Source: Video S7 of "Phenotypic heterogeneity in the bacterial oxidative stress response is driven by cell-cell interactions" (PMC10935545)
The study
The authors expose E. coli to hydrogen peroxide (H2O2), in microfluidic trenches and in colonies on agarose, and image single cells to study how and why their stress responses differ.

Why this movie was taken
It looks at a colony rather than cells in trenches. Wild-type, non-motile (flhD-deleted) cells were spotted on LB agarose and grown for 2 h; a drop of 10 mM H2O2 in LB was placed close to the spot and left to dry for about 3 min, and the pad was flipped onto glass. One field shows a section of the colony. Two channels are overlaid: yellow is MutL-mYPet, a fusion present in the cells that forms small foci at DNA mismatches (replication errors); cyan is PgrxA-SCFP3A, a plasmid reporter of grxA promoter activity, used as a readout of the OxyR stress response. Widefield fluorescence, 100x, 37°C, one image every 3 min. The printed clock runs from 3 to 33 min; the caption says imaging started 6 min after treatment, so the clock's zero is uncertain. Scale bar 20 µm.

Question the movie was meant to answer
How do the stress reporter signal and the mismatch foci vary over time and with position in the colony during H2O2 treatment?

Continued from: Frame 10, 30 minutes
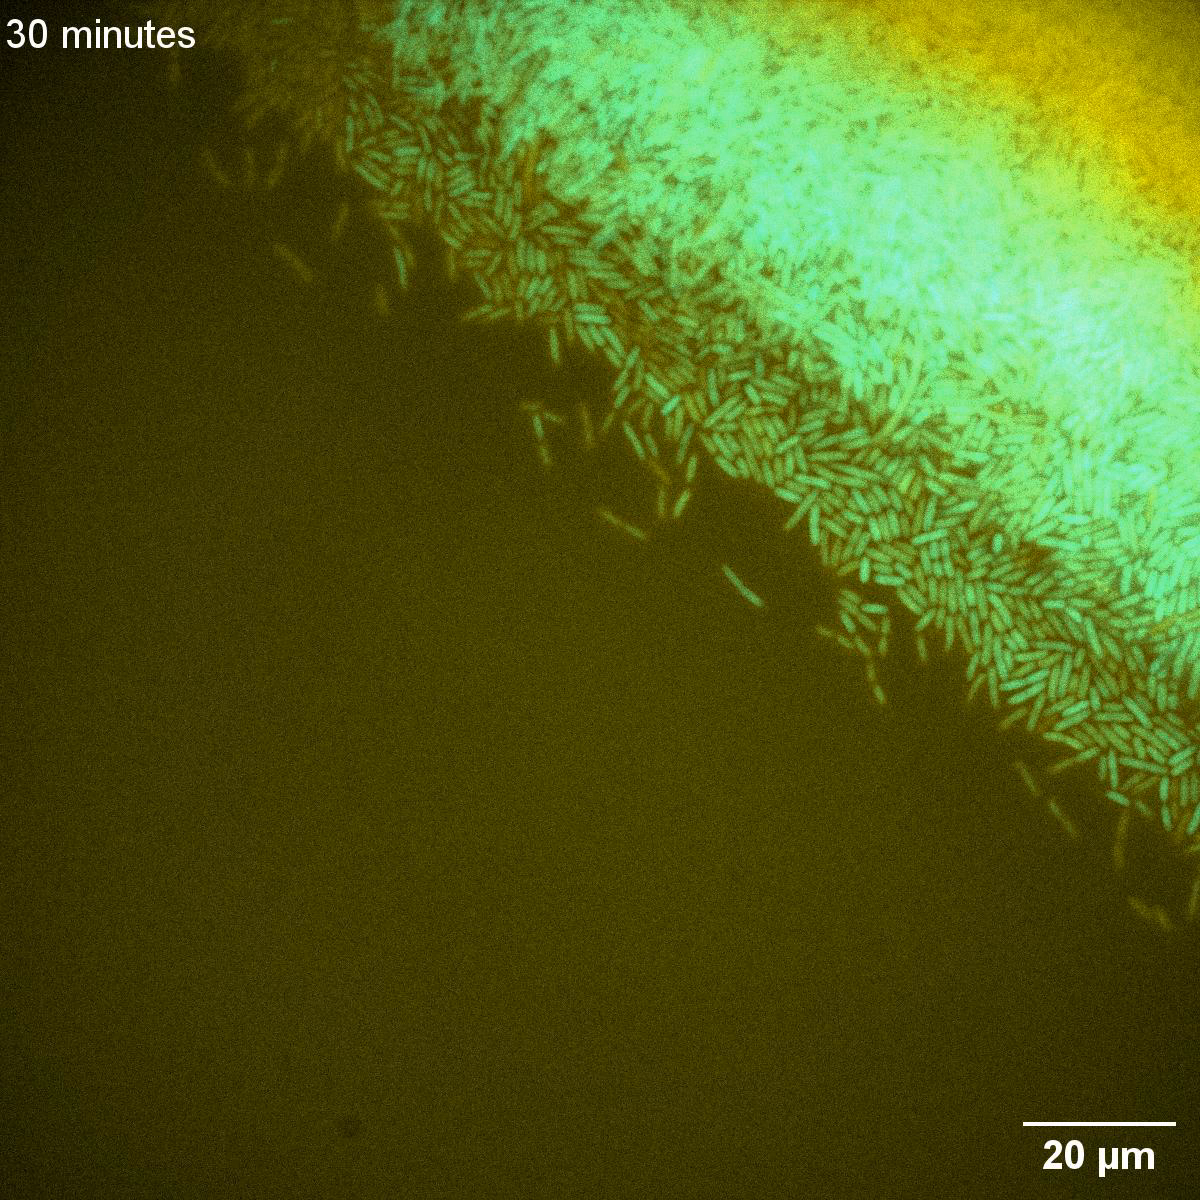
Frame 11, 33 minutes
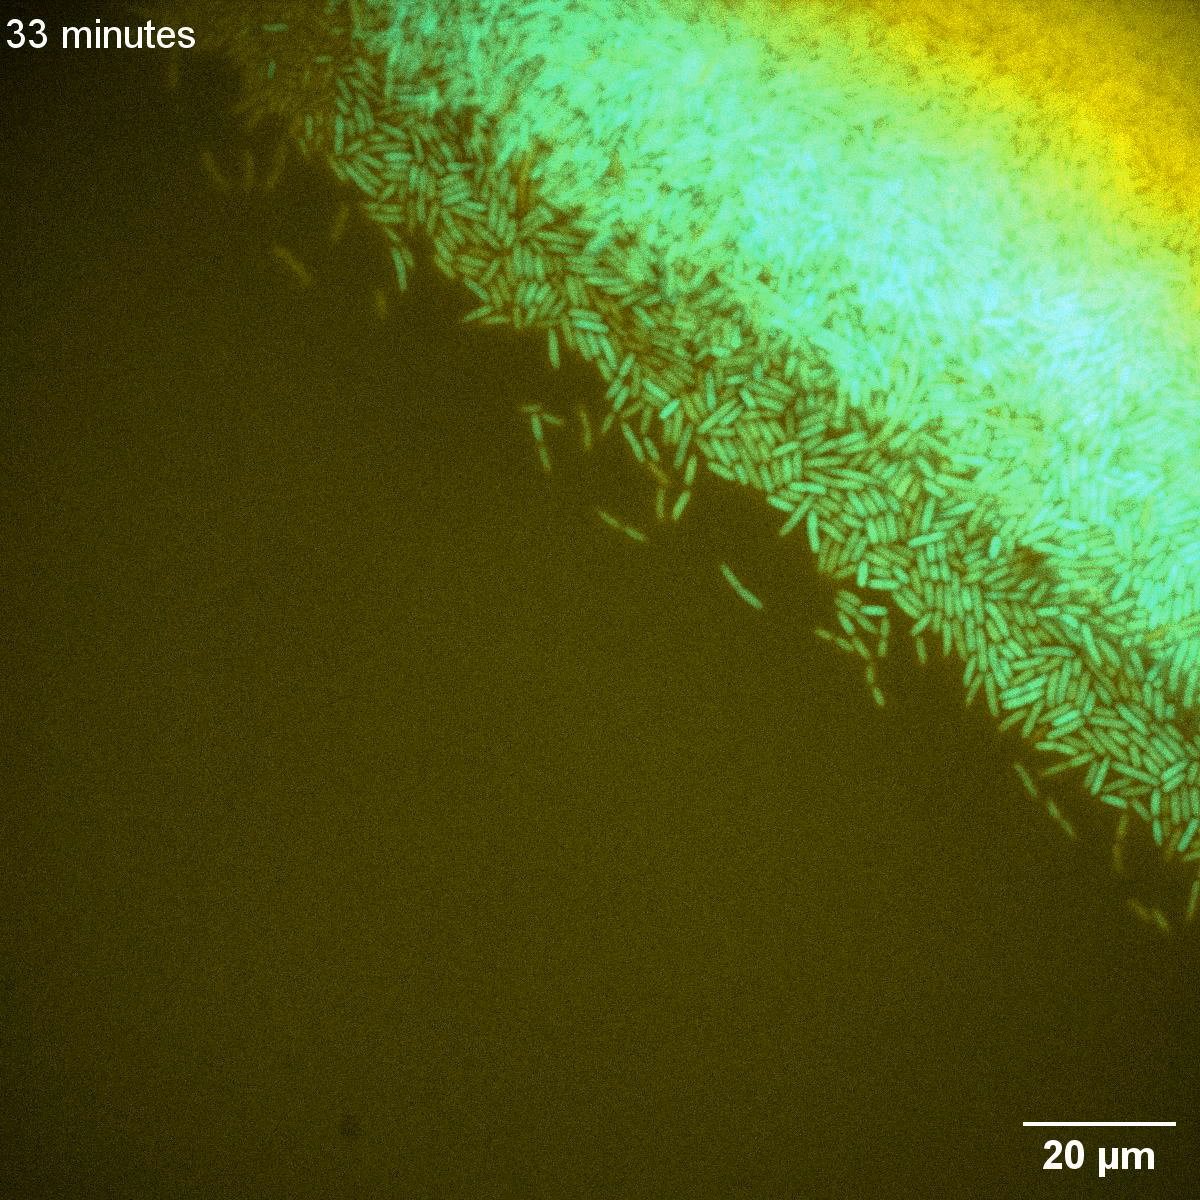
The OxyR response is still building, and the last lagging stretch of packed edge is now joining it: rods beside the sparsest stretch of rim, dim three minutes ago, carry clear PgrxA-SCFP3A. Rim and band cells also brighten, so reporter protein is still being made or is maturing. Few dark rods remain in the packed rim, so most laggards were slow rather than dead or plasmid-free.

The most distant rods stay dim and do not lengthen, consistent with heavier damage where few neighbours share scavenging. Signal at the band's inner margin creeps inward by about 2 µm, but the band's shape there is unchanged, so accumulation and light spread explain it at least as well as newly switched-on cells. The deepest cells remain silent while their diffuse MutL-mYPet rises again, to more than twice its 12-minute low. They are probably growing and piling up, or raising MutL per cell, without OxyR induction.

The rim advances by about 0.6 µm, as fast as the band, the quickest it has moved, so expression continues in a colony that is expanding again. MutL foci stay scarce. Over the whole movie they fell steadily from the first frame, with no new burst in visible cells; reporter overlay and haze limit this late reading.

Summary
H2O2 enters E. coli, oxidises OxyR and damages DNA, while the cells' own scavengers destroy it. A packed colony can therefore probably turn one dose into a gradient. At clock 3-15 minutes PgrxA-SCFP3A was undetectable everywhere, while MutL foci fell from over 100 in the field to a handful. The reporter first appeared at 18 minutes about 40-50 µm behind the rim; by 21 a band about 30-55 µm behind it was strongly on, while most rim cells, isolated rods and the deep interior were not. Many rim cells joined at 24 minutes, and nearly all those in the packed rim by 33, except toward its sparsest end. The most likely explanation is that high peroxide delayed protein synthesis at the rim until scavenging lowered the dose; neither peroxide nor translation was measured. Most distant rods stayed dim. The deepest cells stayed silent for the reporter, yet their MutL-mYPet more than doubled from 12 to 33 minutes, so they look shielded and active. The packed colony expanded throughout: the rim moved outward about 2.5-3 µm and the band about 4 µm, slowest near 12-15 minutes and fastest at the end.

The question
The movie answers clearly for the stress reporter and only partly for mismatches. PgrxA-SCFP3A appears first in a subsurface band (18-21 minutes), then at the rim (24-33), reaches few distant rods and leaves the deep interior silent, with its inner margin nearly fixed. Order of appearance therefore does not simply follow exposure. MutL foci are most numerous at 3 minutes, at the rim and deeper, and decline steadily to scarcity by 15-18, before or as the first reporter appears, with no later rise detected. That could be the tail of the brief mismatch burst known after sudden H2O2 (PMC9827559), or errors lost as replication slowed. The lack of a pre-treatment frame, mild bleaching, haze over the interior and the later reporter overlay prevent a firm conclusion about mutagenesis or its dependence on position.

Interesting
1. Induction travels along the packed rim toward its sparsest stretch (24-33 minutes). Local cell number may set how fast peroxide is cleared. I am confident of the pattern, less of the cause. Test: vary spot density, mix in scavenger-deficient cells and image a peroxide sensor.

2. In places, outermost cells glow while cells between them and the band remain dim (24-30 minutes). Peroxide dose may not fall smoothly inward, or nutrients and oxygen may limit recovery there; defocus of stacked cells is a real alternative. Confidence is low to moderate. Test: confocal stacks with a constitutive reporter and a peroxide sensor.

3. The deep interior brightens in MutL-mYPet without inducing grxA, and the band in front of it is pushed outward. Shielded cells may keep growing and drive the edge, although more MutL per cell could add brightness. One isolated rod that induced grxA early also lengthens from about 5.7 to 7.3 µm, while a dim outlier does not, so induction may mark cells resuming growth. Confidence is high for the movement and brightening, moderate for interior growth and low for the single rod. Test: track cells by phase contrast and confocal stacks for longer, with a growth-neutral marker and a viability dye.

